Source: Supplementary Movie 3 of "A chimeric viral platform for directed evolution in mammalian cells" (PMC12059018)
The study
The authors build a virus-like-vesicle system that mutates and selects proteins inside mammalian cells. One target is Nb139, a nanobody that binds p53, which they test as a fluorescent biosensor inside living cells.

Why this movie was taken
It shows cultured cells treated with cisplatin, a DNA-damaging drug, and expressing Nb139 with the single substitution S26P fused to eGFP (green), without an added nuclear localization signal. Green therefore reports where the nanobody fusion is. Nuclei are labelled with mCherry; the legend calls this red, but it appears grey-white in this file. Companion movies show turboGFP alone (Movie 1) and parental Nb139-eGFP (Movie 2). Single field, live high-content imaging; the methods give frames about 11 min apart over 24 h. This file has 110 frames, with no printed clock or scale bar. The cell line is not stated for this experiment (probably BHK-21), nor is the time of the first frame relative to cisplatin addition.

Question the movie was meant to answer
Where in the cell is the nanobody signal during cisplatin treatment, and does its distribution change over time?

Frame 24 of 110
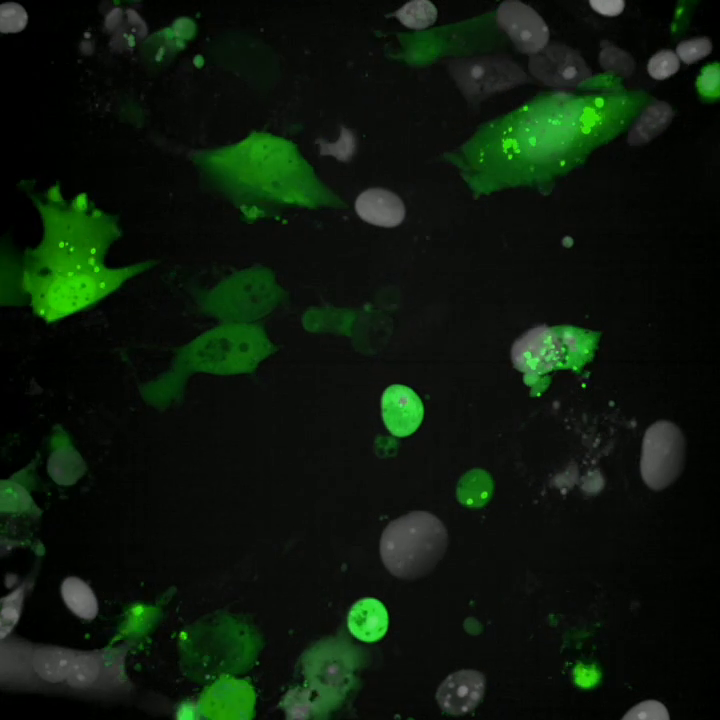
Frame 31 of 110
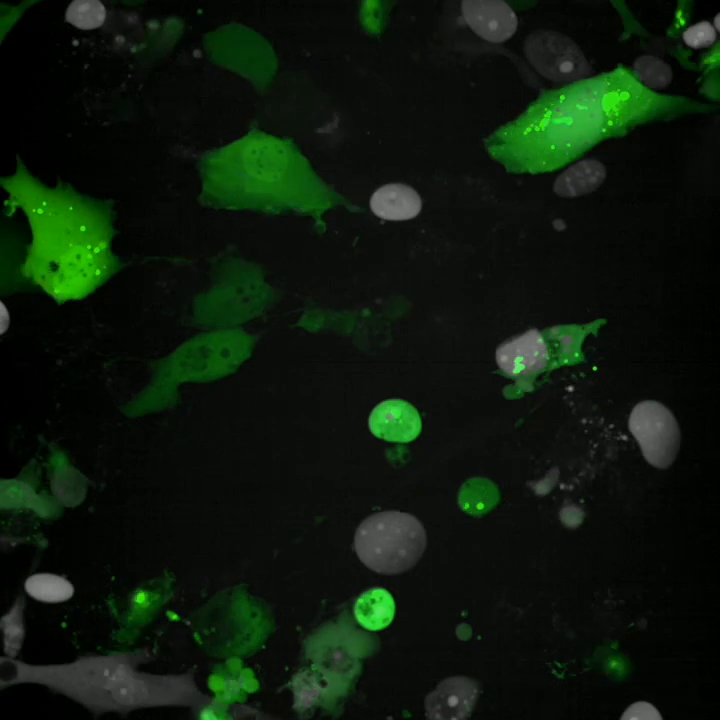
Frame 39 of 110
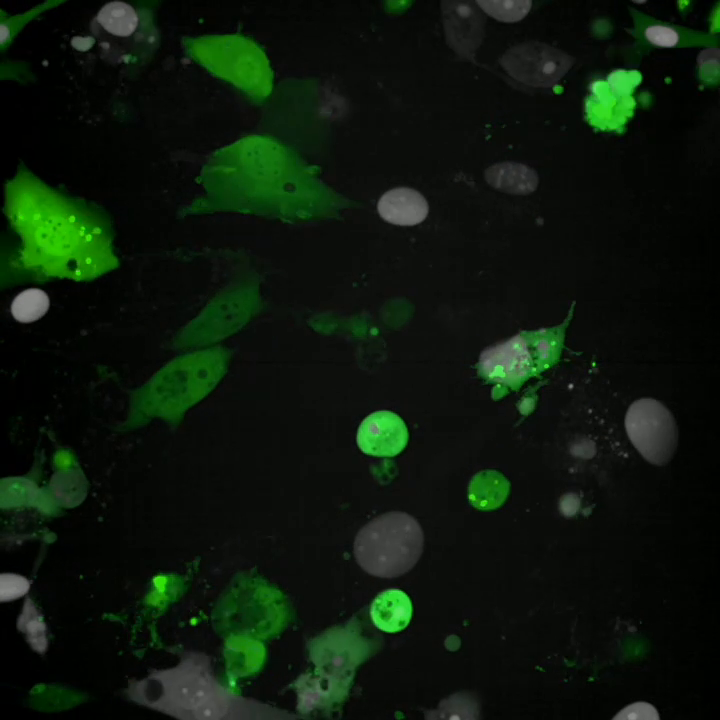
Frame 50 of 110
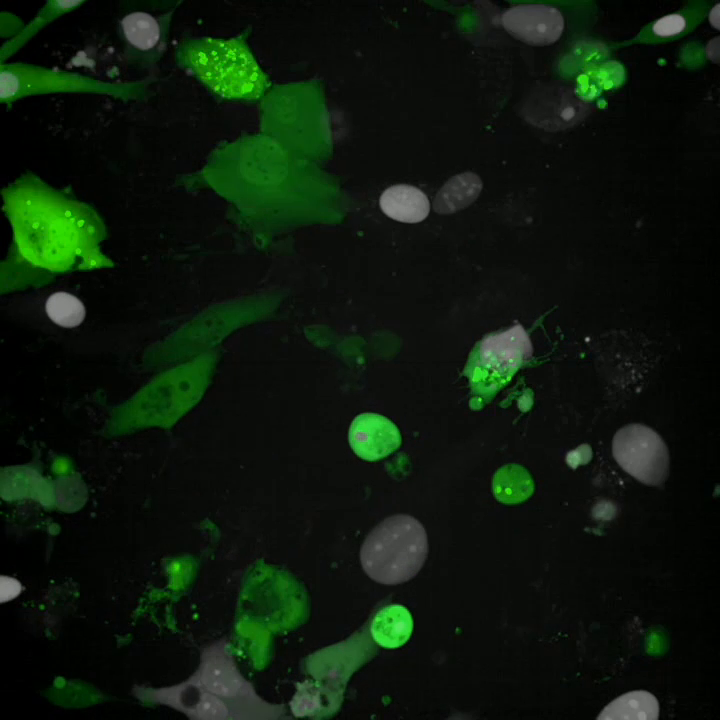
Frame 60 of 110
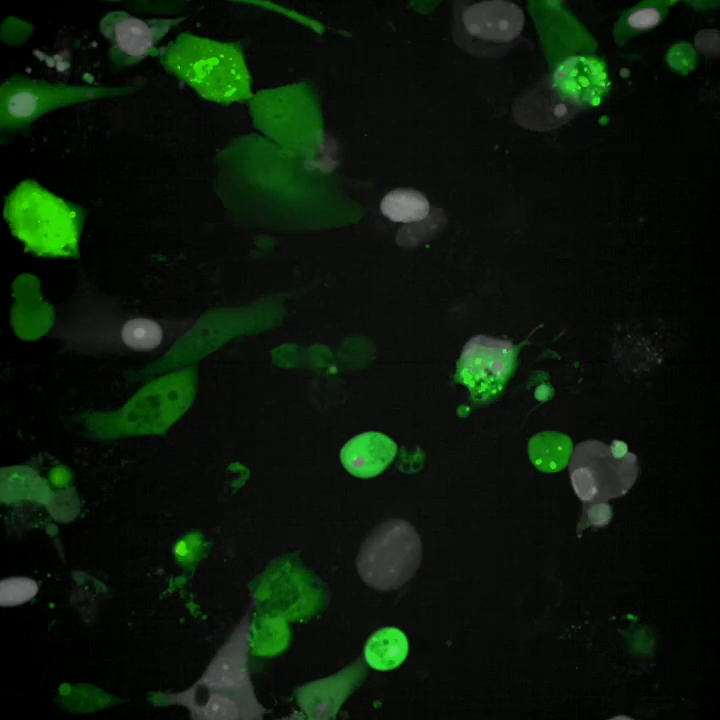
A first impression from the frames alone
Nuclear enrichment precedes abrupt formation of many nanobody bodies as expression rises. Seen: the cell brightens smoothly, its nucleus becomes a brighter oval around nucleolus-like gaps (notes: about 1.0 to 1.4 times cytoplasm), and by frame 47 dozens of puncta fill the body. The neighbour that switches on later and stays dimmer remains smooth. Inference: Nb139-S26P may accumulate in the nucleus until soluble binding or volume capacity is exceeded and then condense. The order in one cell is compatible with p53 binding, with concentration-driven phase separation, or with a thickness change as the cell compacts.

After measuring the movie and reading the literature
Brightening cell suddenly fills with nanobody clumps
In one cell followed as it makes more and more of a fluorescent p53-binding nanobody, the nucleus becomes slightly brighter than the cytoplasm, and then within about an hour dozens of bright clumps appear, mostly outside the nucleus, and later merge beside it.

What cannot be decided comes first: p53 is unlabelled, there are no z-stacks, no aggregate or organelle marker, no untreated movie, and display scaling between movies is unknown. The mechanism is therefore inferred.

The observation is real in the one cell followed from first expression. It brightens smoothly about fivefold between frames 29 and 43. Its nucleus/cytoplasm ratio is 1.08 at frame 31 and 1.21 at frame 43, before definite bodies. Bodies outside the nucleus then rise from 0-1 to 28 by frame 49, about an hour. A stricter detector gives the same timing with fewer counts. mCherry and clipping do not explain the earlier nuclear excess.

The details shift the meaning. At frame 49, 28 of 34 detected peaks lie outside the nucleus. The steepest ratio increase, to 1.39, comes while bodies appear and diffuse cytoplasm dips; the nuclear level is nearly flat. Bodies later merge into a clump beside the nucleus in a cell still intact, though rounded, about 60 frames on. This resembles cytoplasmic aggregation followed by collection, more than overflow from a filled nucleus.

Three of three bright S26P cells examined form bodies; two of two dimmer cells stay smooth, one with an equal nuclear ratio. Onset levels span about 114-164 units, so no sharp common threshold is shown. One very bright parental cell also gains bodies, so S26P is not required. None of three turboGFP cells at similar display brightness shows bodies before blebbing or leaving view. That is a visual judgement: both spot counters gave hits on rims, tips and grey nuclei there.

The early nuclear rise does not require p53. Delayed entry of new protein fits better than a constant ratio, but dependence on level or a free offset fits nearly as well. One cell cannot separate these.

The source reports nuclear translocation and "nuclear puncta prior to cell death" and marks foci in other S26P cells and in a parental cell. It does not plot foci against expression, and its S26P panels stop before this burst. In this cell the bodies are mainly cytoplasmic and death does not promptly follow, a caution for reading foci as p53 signal.

Aggregation of nanobody fusions at high expression is established, as are perinuclear collection and threshold growth of other inclusions. Seen: order, location, merging and recurrence with parental nanobody. Untested: cause, material state and p53. I judge it a new instance of known behaviour.

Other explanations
1. p53-bound nanobody fills nuclear capacity and then condenses (first reader): about 10%. For: N/C rises first; p53 rises in cisplatin-treated BHK-21 nuclei. Against: mostly cytoplasmic bodies; 1 of 1 large smooth cell has N/C 1.2-1.4 without bodies; parental bodies. Untested: p53 label or knockout.
2. Slow nuclear entry of new protein explains the early N/C rise (compatible with aggregation): about 40% as cause of that rise. For: N/C rises as fractional growth slows (Spearman -0.90); entry-lag fit RSS 51 against 175 for a constant ratio. Against: N/C tracks level at least as well (0.95), and a free linear offset fits nearly as well (RSS 74, same parameter number); 1 cell.
3. Thickness or compaction alone: about 15% for the N/C rise, under 5% for bodies. Area falls 3418 to 2887 (f35-41), then recovers to 3138 (f43) as N/C rises. z-stack needed.
4. Vesicles, lysosomes or other organelles collecting the fusion, rather than aggregates: about 15%. Round bodies fit; no marker excludes it. Apoptotic blebs are unlikely, as bodies are inside an intact outline for about 60 frames.
5. Video, clipping or focus artefact: under 3%.

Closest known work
Nearest: PMC6640688 (passages opened): high chromobody expression can cause misfolding and aggregation, e.g. lamin chromobody in HeLa. Same kind; different nanobody, and no single-cell onset in what I read.
PMC9683787 (passages opened): 42 of 75 nanobody fusions unstable in cells, with aggregates in cytoplasm and nucleus. Same kind; binned images. The source says its reference 36 classes Nb139 as stable; I found no 4QO1 passage there.
PMC6322900 (passages opened): polyglutamine-EGFP clusters gather into a perinuclear aggresome as cytoplasm dims. Similar course, different protein.
PMC8368079 (passages opened): huntingtin inclusions need a threshold concentration, in yeast.
Left as new: the timed sequence in one Nb139-S26P cell, the mainly cytoplasmic position, and survival of that cell. No paper on Nb139 foci found.

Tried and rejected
Automatic segmentations leaked (a check before f32 and in several frames from f49) and were replaced by hand-placed nuclear centres. Nuclear position before about f34 is extrapolated, so N/C at f29-33 is weak.
First box-wide spot counter rose to 19 in a turboGFP cell. A stricter detector still scores 0-9 per turboGFP box, against 8-18 in Nb139 boxes after body formation; in the frames drawn (f15, f22, f48), turboGFP hits sit on grey nuclei, gap rims or cell tips, not bright round bodies. The counts alone therefore do not separate the controls; absence of bodies is a visual judgement. The left S26P cell changes only from 1-2 to 4-9 hits.
Pre-burst mCherry contamination and clipping rejected. A pure background offset would need about 30 units, more than the first-frame cytoplasm (inference).

